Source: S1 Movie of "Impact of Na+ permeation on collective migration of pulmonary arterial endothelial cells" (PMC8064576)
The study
The authors scratch confluent monolayers of rat pulmonary artery endothelial cells (PAECs), or lift a barrier between two cell patches, and follow the cells for 24 hours. They compare normal medium with medium in which sodium is replaced by choline, and also block or silence particular ion channels.

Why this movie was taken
It is the normal-sodium condition (label "Na+"), the counterpart of a second movie in choline medium. A confluent PAEC monolayer was scratched with a pipette tip, rinsed, and kept in regular DMEM with 2% serum at 37 °C and 5% CO2 on the microscope stage. Single panel, phase contrast, no fluorescent marker; the cell-free band is the scratch, with monolayer on both sides. One frame every 10 min; the printed clock (hours:minutes:seconds) runs from 00:00:00 to 24:00:00. Scale bar 50 µm. The caption gives a 20× Olympus objective, whereas the methods give a 10× Nikon for time-lapse, so the objective is uncertain.

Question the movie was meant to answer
How do the cells at the scratch edges and within the monolayer behave over 24 hours when sodium is present?

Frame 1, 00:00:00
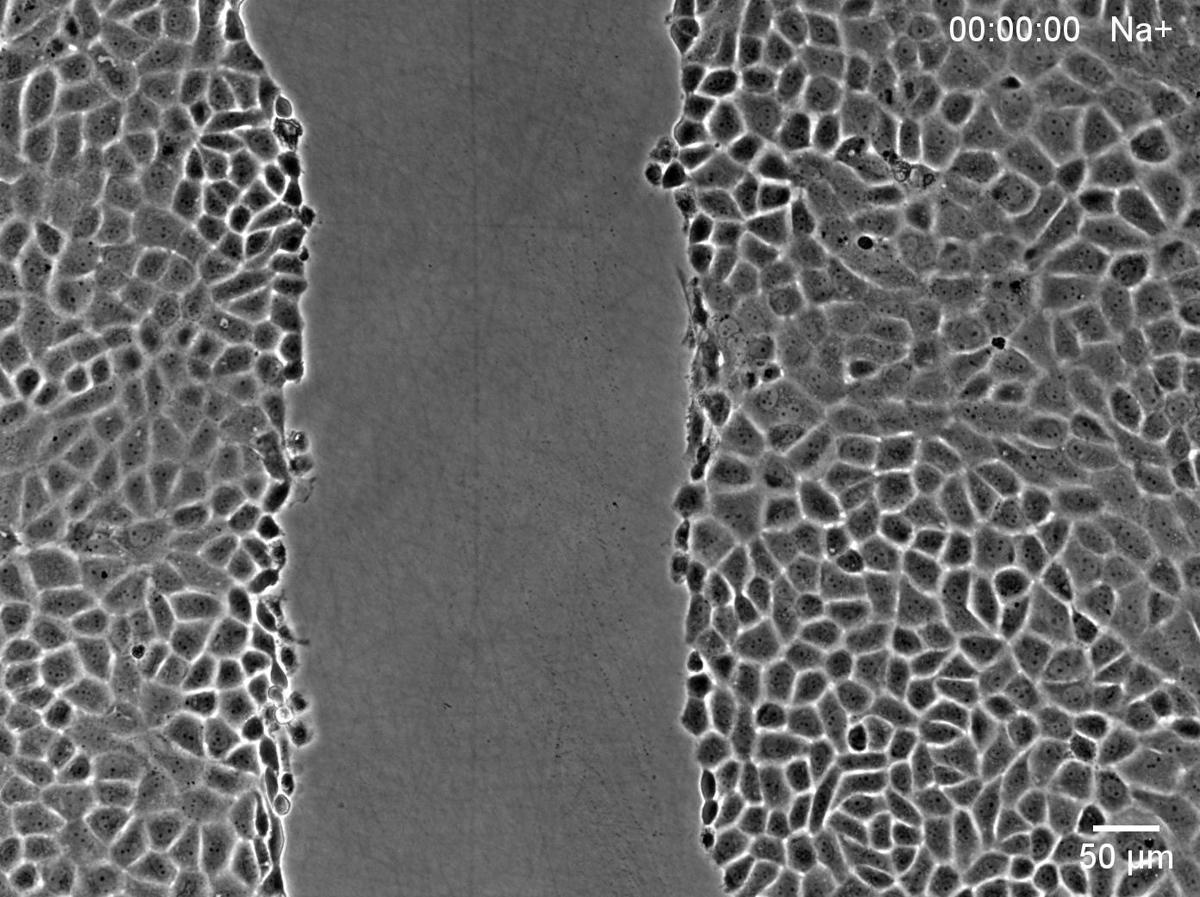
These rat pulmonary artery endothelial cells form a single sheet like the one lining the lung artery, where neighbours held by cadherin junctions make a barrier between blood and vessel wall. In a confluent sheet, contact on all sides restrains movement. In other endothelial and epithelial layers, removing neighbours frees an edge: Rac-driven actin assembly pushes out lamellipodia, new adhesions grip the substrate, and junctions pass the pull back to follower rows. Sodium could enter this machinery through channels and exchangers that set membrane potential, cell volume, pH and calcium; this movie supplies the normal-sodium baseline for asking whether it matters.

The sheet has just been wounded and has not visibly begun to respond. The pipette tip has stripped a band about 300 µm wide, leaving two nearly straight margins. Cells along them are small, dark and rounded or squeezed parallel to the cut, with no broad lamellipodia, and shreds of damaged cells still cling there; they have probably recoiled or been crushed by the tip. Behind them the cells remain tightly packed polygons with clear nucleoli and phase-bright borders, showing no common orientation toward the gap. Packing varies, with flatter, larger cells among compact ones, so different stretches of margin may start with different reserves of cells.

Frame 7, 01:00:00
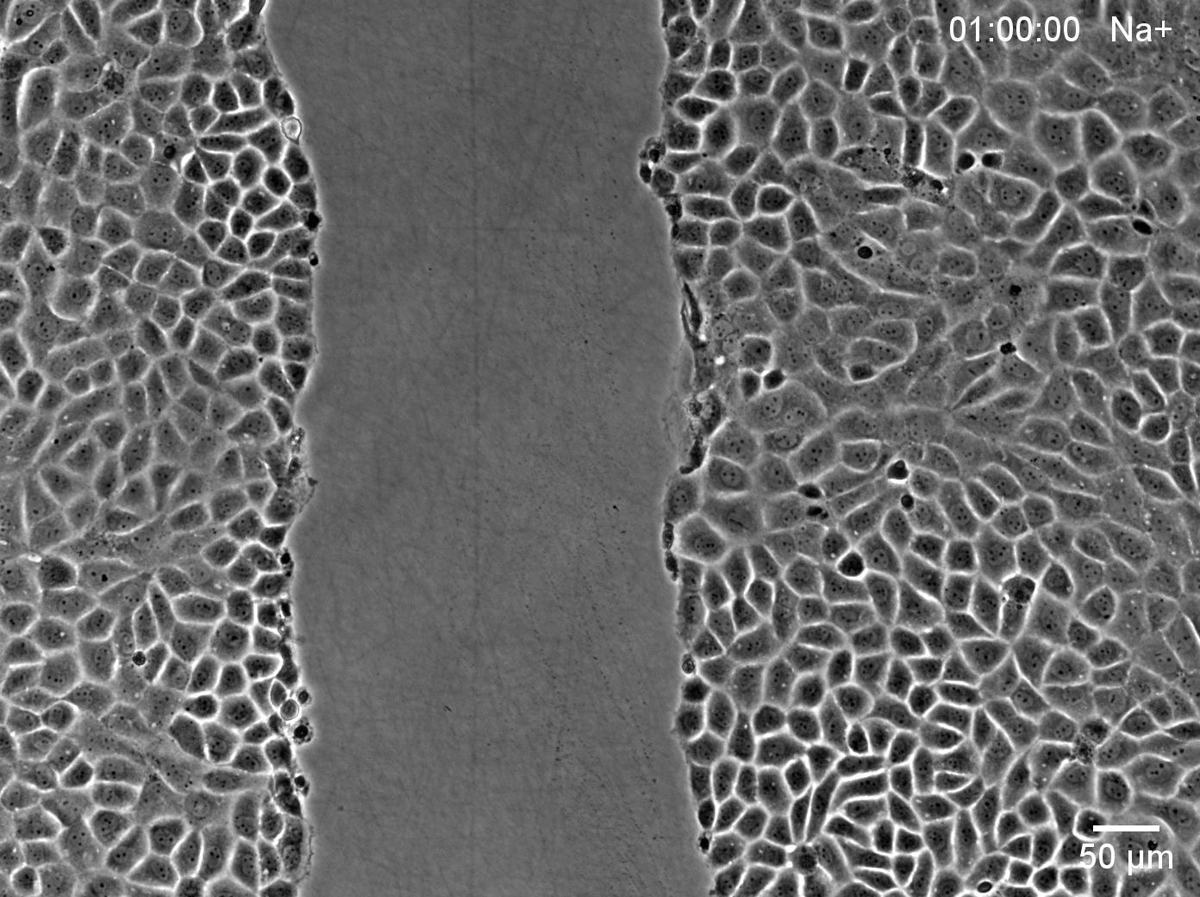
The edge cells have left the rounded, recoiled state and begun to spread. Both margins have advanced roughly 10 µm into the gap, while marks on the bare dish stay put, so this is real cell movement. The margins are smoother, and many formerly squeezed cells are broader, suggesting that much of the early deformation was reversible. Rac-driven protrusion and new adhesions probably power this, though passive re-spreading of compressed cells could contribute. Beside the strip of damaged cells, living cells extend a thin lamella past it while the remnants barely move. Well behind the margin, cells keep their polygonal packing and show no consistent shift toward the gap, so the pull has not visibly reached deep rows.

Division continues inside the sheet: several cells behind one margin round up and split into small, dark daughter pairs, some within about 20 minutes. These cells were almost certainly committed to mitosis before wounding, since DNA replication alone takes hours.

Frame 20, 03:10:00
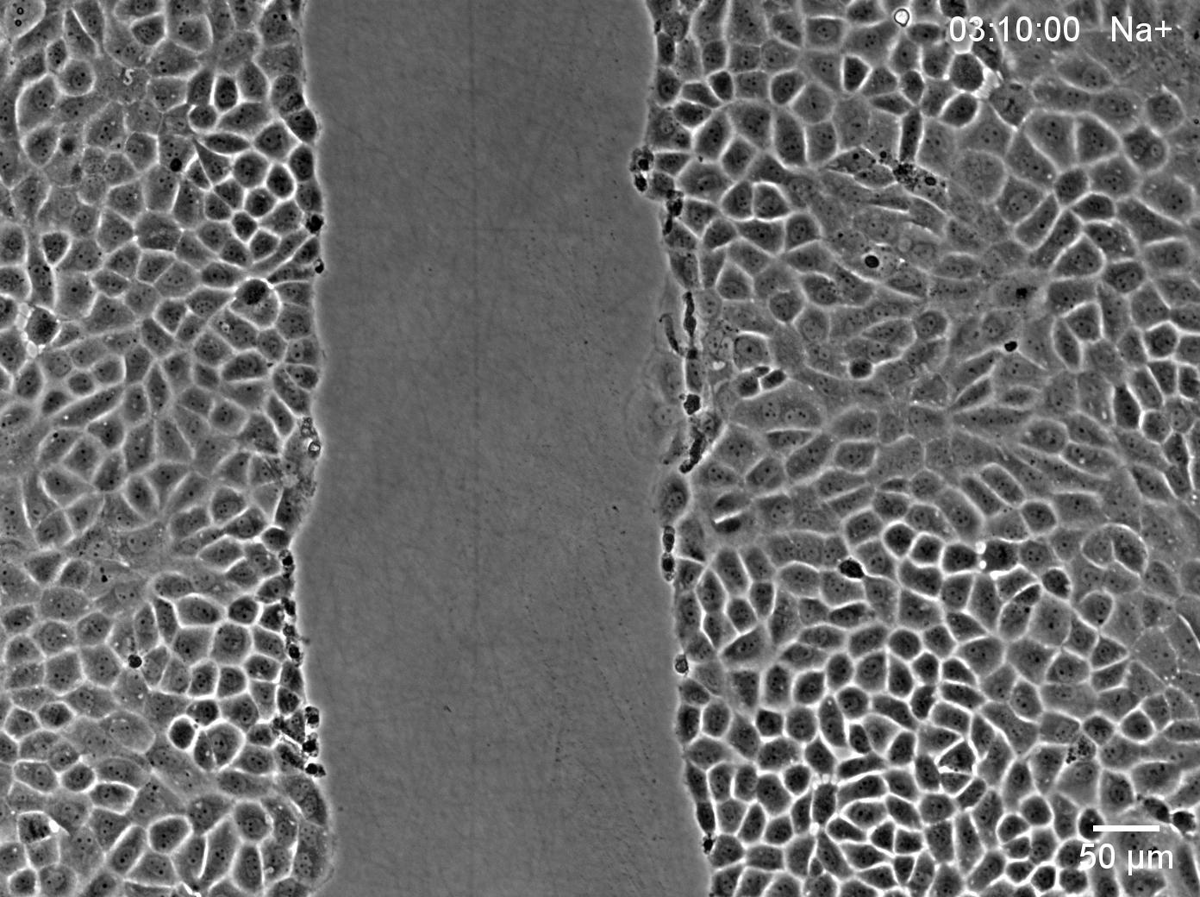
The cells are now entering the gap stretch by stretch. Along the upper part of one margin the sheet has gained about 25-30 µm, filling a hollow in the edge. Below it, debris-lined stretches gained only a few micrometres, and densely packed cells on the opposite side have hardly moved. Dead remnants may hinder adhesion, and tight neighbour contacts may hold cells back, but the movie cannot separate these causes. At the damaged strip, the lamella has become a broad, very thin sheet well ahead of the stationary remnants, probably an actin-driven protrusion outpacing its cell body. Deep cells still show no common drift toward the wound.

Mitosis continues alongside migration. One cell behind a margin stays rounded for over an hour, shows two separating chromatin masses at 02:30, and its daughters then flatten. Another divides just behind the opposite edge. Many dark daughters from earlier divisions have re-spread and rejoined the sheet, so division adds cells without visibly breaking it.

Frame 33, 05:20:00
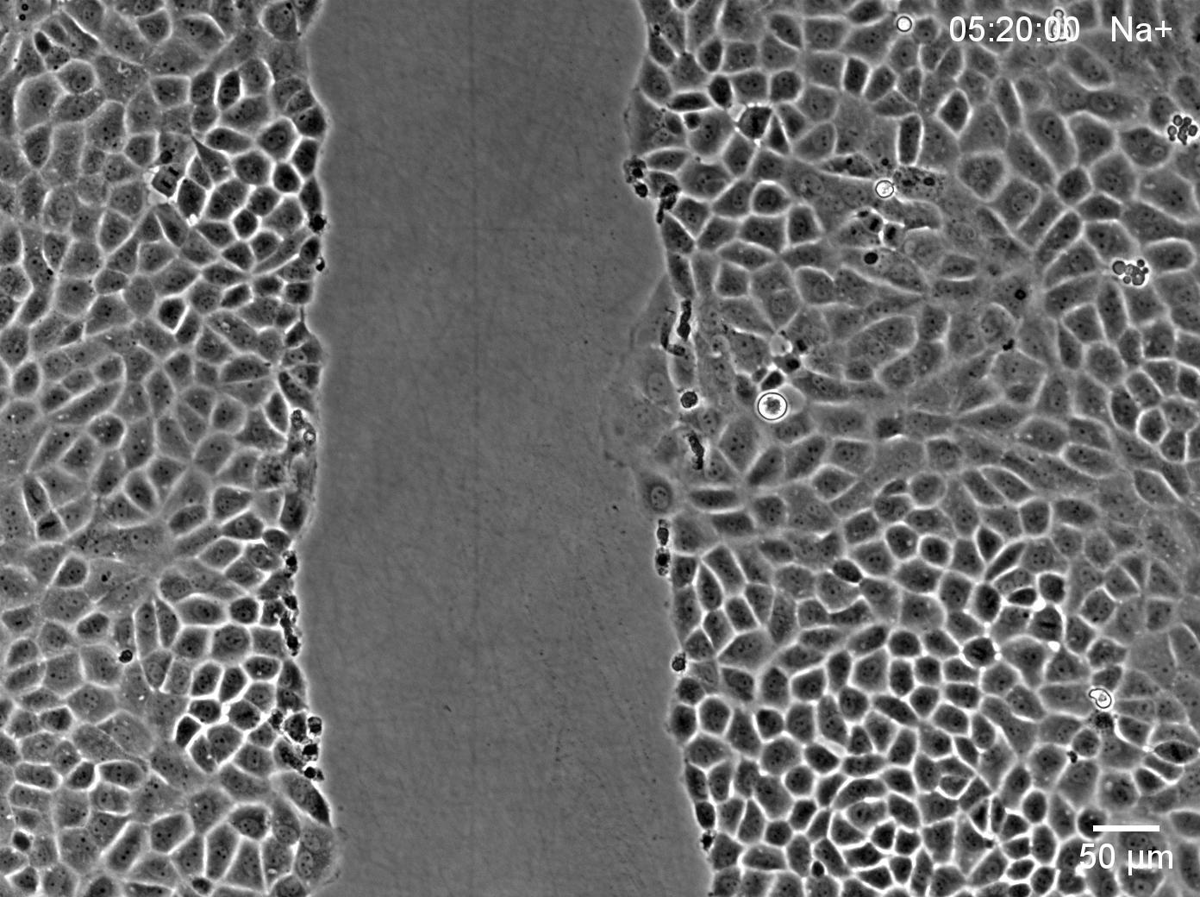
The sheet is still advancing locally, and its fastest stretch now looks like a true moving front. Beside the damaged strip, the lamella has gained about another 30 µm, and nuclei now lie within the protruding region, so cell bodies are following their protrusions, probably by actomyosin contraction against new adhesions. The remnants stay put and are now surrounded by living cells, so debris is not an absolute barrier. Yet the debris-lined stretch opposite and the densely packed lower margin have barely moved, and deep cells still show no common drift.

Turnover continues. A cell deep in the sheet aligns its chromosomes by 03:30 and has small daughters by 04:20, while another shows a metaphase plate now. Near the damaged strip, a cluster of blebs appears and later becomes a swollen, phase-bright sphere, probably apoptosis followed by secondary necrosis. Neighbours cover the bare-looking patch beside it. Similar clusters elsewhere could be local deaths or settled floating cells.

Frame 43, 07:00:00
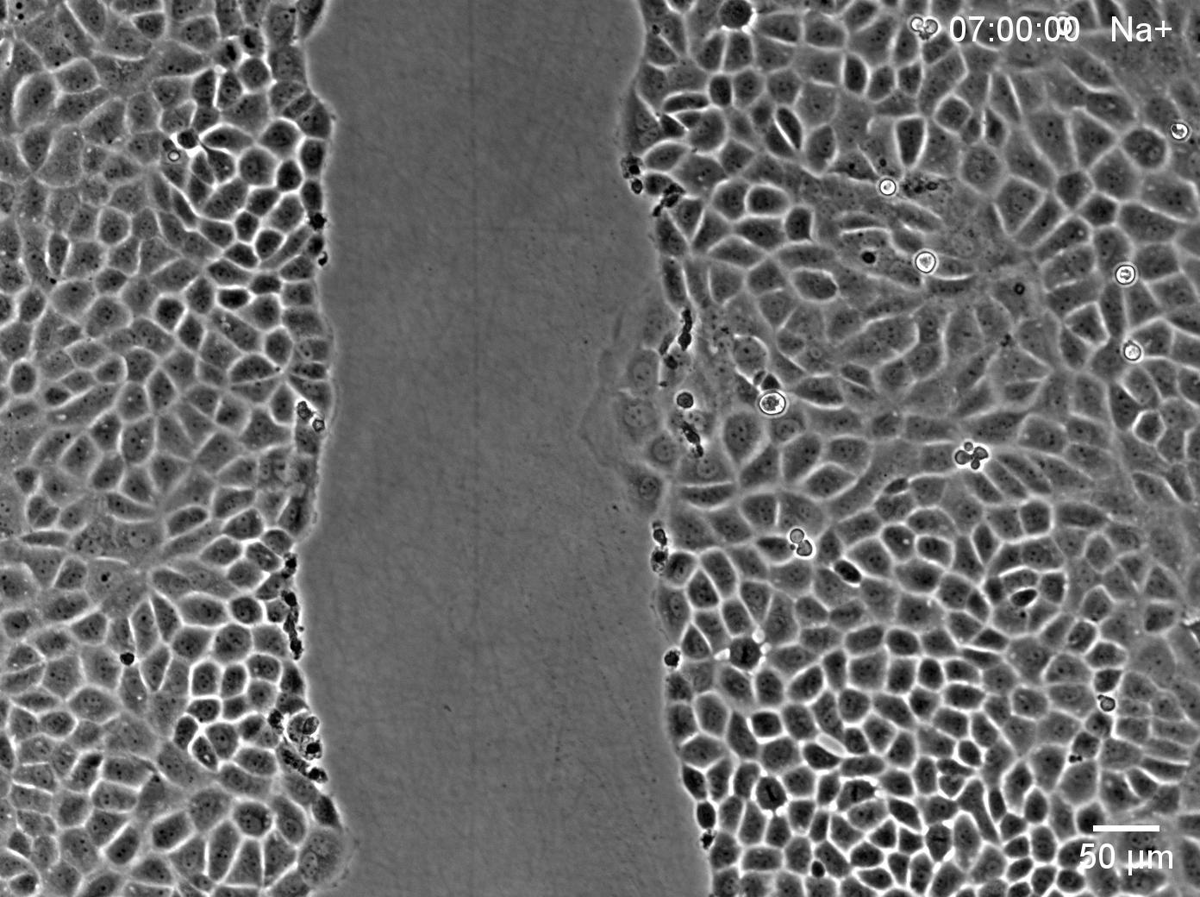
The leading stretch is still moving as a multicellular front: beside the damaged strip the lamella has gained roughly another 15 µm and widened along the wound, and a short row of nuclei now lies beyond the stationary remnants. Behind it, large flat cells cover ground near the earlier death, so spreading probably supplies much of this advance. The opposite margin is creeping forward by about 5-10 µm in places, while the densely packed lower margin has hardly moved. Deep cells still show no common drift, so any pull from the front remains short-range or too weak to displace them.

The earlier metaphase cell has divided by about 06:10 and its daughters are re-spreading, while a close neighbour has also divided. Rounded mitotic cells now sit in the compact region.

Several new clusters of dark blebs appear over the sheet, and some become phase-bright spheres within about an hour. That sequence favours apoptosis followed by secondary necrosis. Because no lasting hole opens beneath them, these cells were probably extruded as neighbours closed in, though some may have settled from the medium.

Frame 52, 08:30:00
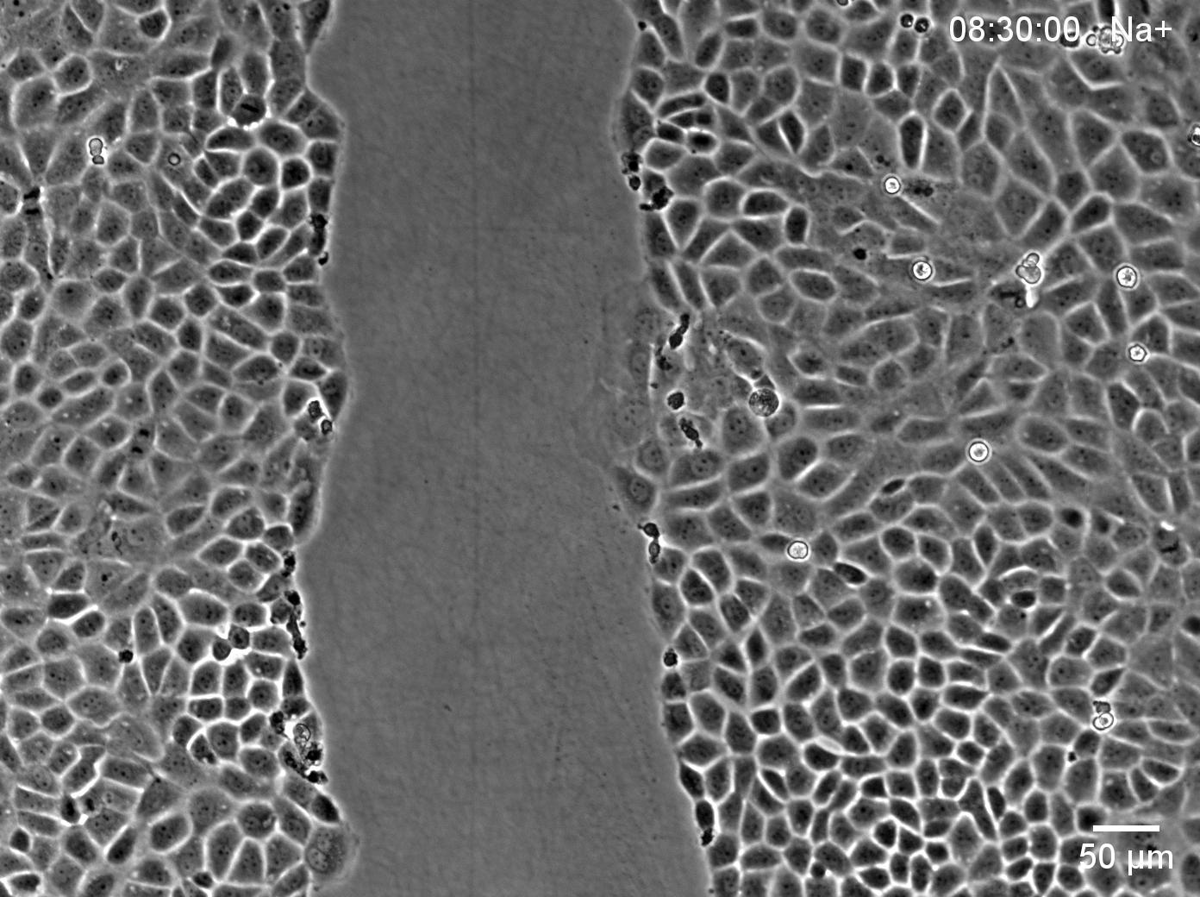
The advance has slowed beside the damaged strip: the thin leading lamella holds roughly its earlier position, while several nuclei behind it shift about 5-10 µm toward the gap. Cell bodies are probably catching up as actomyosin pulls against established adhesions. Some remnants there have moved slightly with the cells, so they are not all fixed to the dish. The opposite margin creeps forward by up to about 10 µm in places, but the compact lower margin still barely moves. The rows behind are now being drawn along in a graded way: since wounding, cells about 40 µm behind the damaged-strip margin have moved some 15 µm gapward and those at 85 µm about 7 µm, while deep cells show no common drift.

Division remains active in the sheet. One deep cell rounds at about 07:20 and has separate daughters by 08:20, while another divides just behind the upper margin.

The death sequence is now clearer. Two blebbed clusters become single phase-bright spheres by 08:20, and an older sphere abruptly turns grainy and dull by 07:30, probably because its membrane ruptured in secondary necrosis. Another cell blebs at 08:00, but the surrounding sheet stays continuous.

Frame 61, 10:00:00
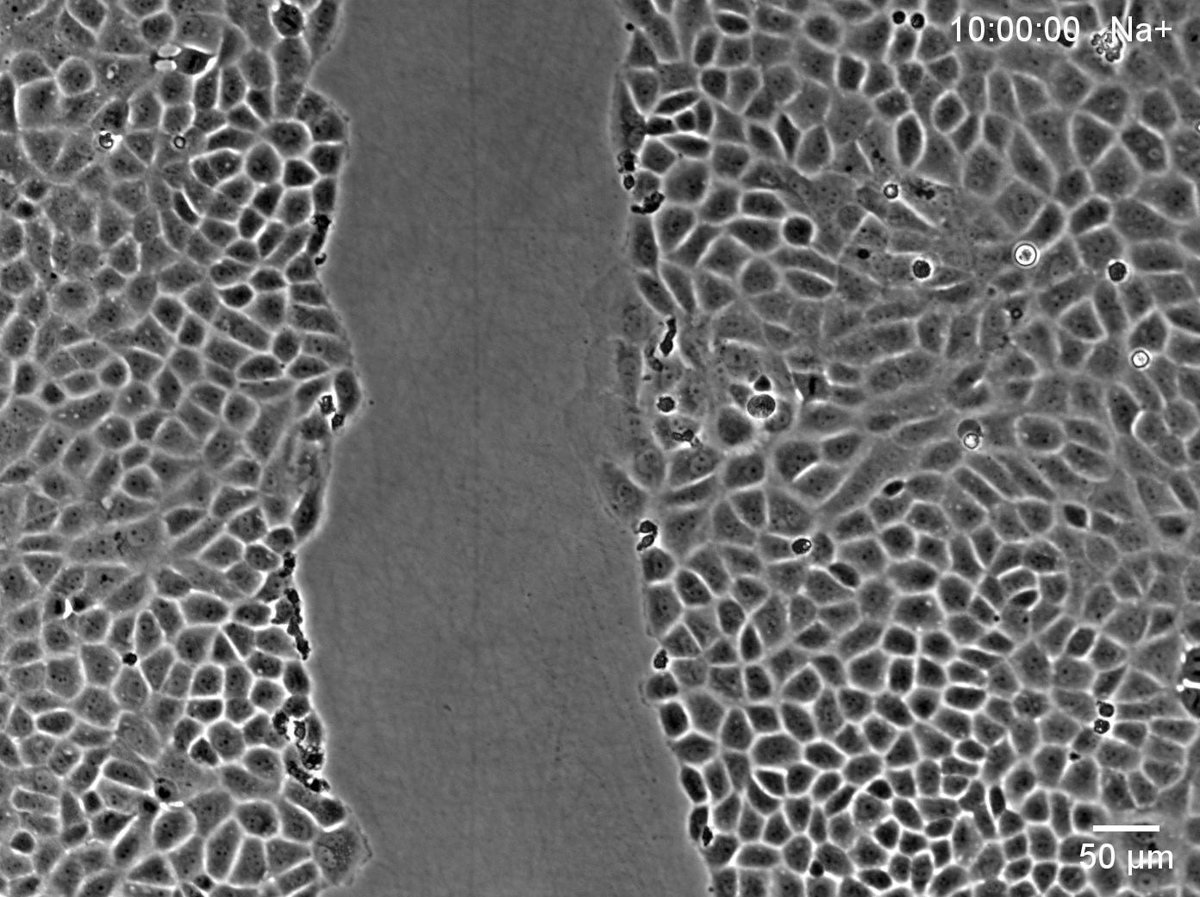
The wound edges are still creeping, with traction now apparently reaching slightly beyond the first cells. Beside the damaged strip the thin lamella gains little, but nuclei and remnants behind it move about 10 µm gapward, so living cells are probably carrying debris as their bodies catch up. The compact lower margin shifts about 5 µm in places, with its attached debris. Opposite, a large flat edge cell pushes a pointed lamella about 10 µm farther, probably by local Rac-driven actin assembly, while debris-lined neighbours hardly move. Deep cells still show no common drift.

Death now shows mainly as loss of integrity: several bright spheres turn dark and grainy, two by 09:00 and others by 09:20, consistent with membrane rupture in secondary necrosis. One sphere becomes lobed before dulling, so blebs need not precede the spherical stage. The sheet beneath stays continuous.

A pair of small, dark daughters near the debris-lined edge has re-spread. From 09:30, a dark bar behind the leading stretch may be a metaphase plate.

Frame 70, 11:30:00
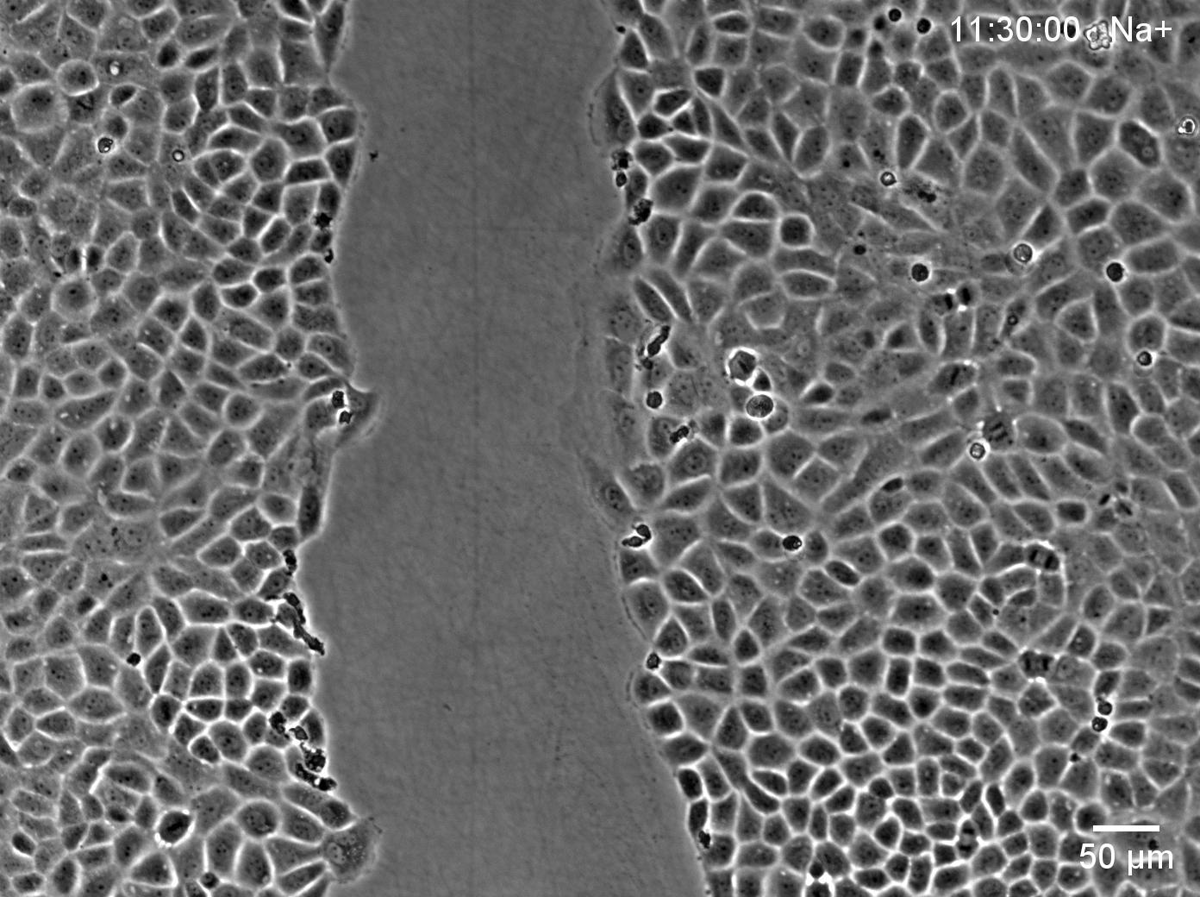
More of the edge is now becoming motile, and closure is speeding up: the gap narrows by about 10 µm per hour on average, roughly double the 4-5 µm per hour of 05:20-08:30. On the damaged-strip side, an upper edge cell spreads a new lamella about 20 µm into the gap, and the upper part of the compact margin, previously almost static, gains about 10-15 µm behind a thin rim; its lowest cells still hardly move. More cells protruding, more than one faster leader, probably explains the rise. Opposite, a cell beside clinging debris pushes a pointed lamella about 10-15 µm past it, so debris slows but does not prevent local protrusion. Cells deep in the sheet still show no clear drift.

Mitosis is frequent among the larger cells behind the leading stretch. The suspected metaphase plate was real: its chromatin has separated by 10:20. A neighbour near the debris divides by about 10:40, another by 11:00 and a fourth by 11:30, while more cells carry plates. In other epithelia, stretch can promote division, but this timing alone cannot show that.

Two bright spheres also turn dull, one by 10:20 and another by 11:20, extending the membrane-rupture pattern. A newly rounded, bright-rimmed cell could be mitotic or dying.

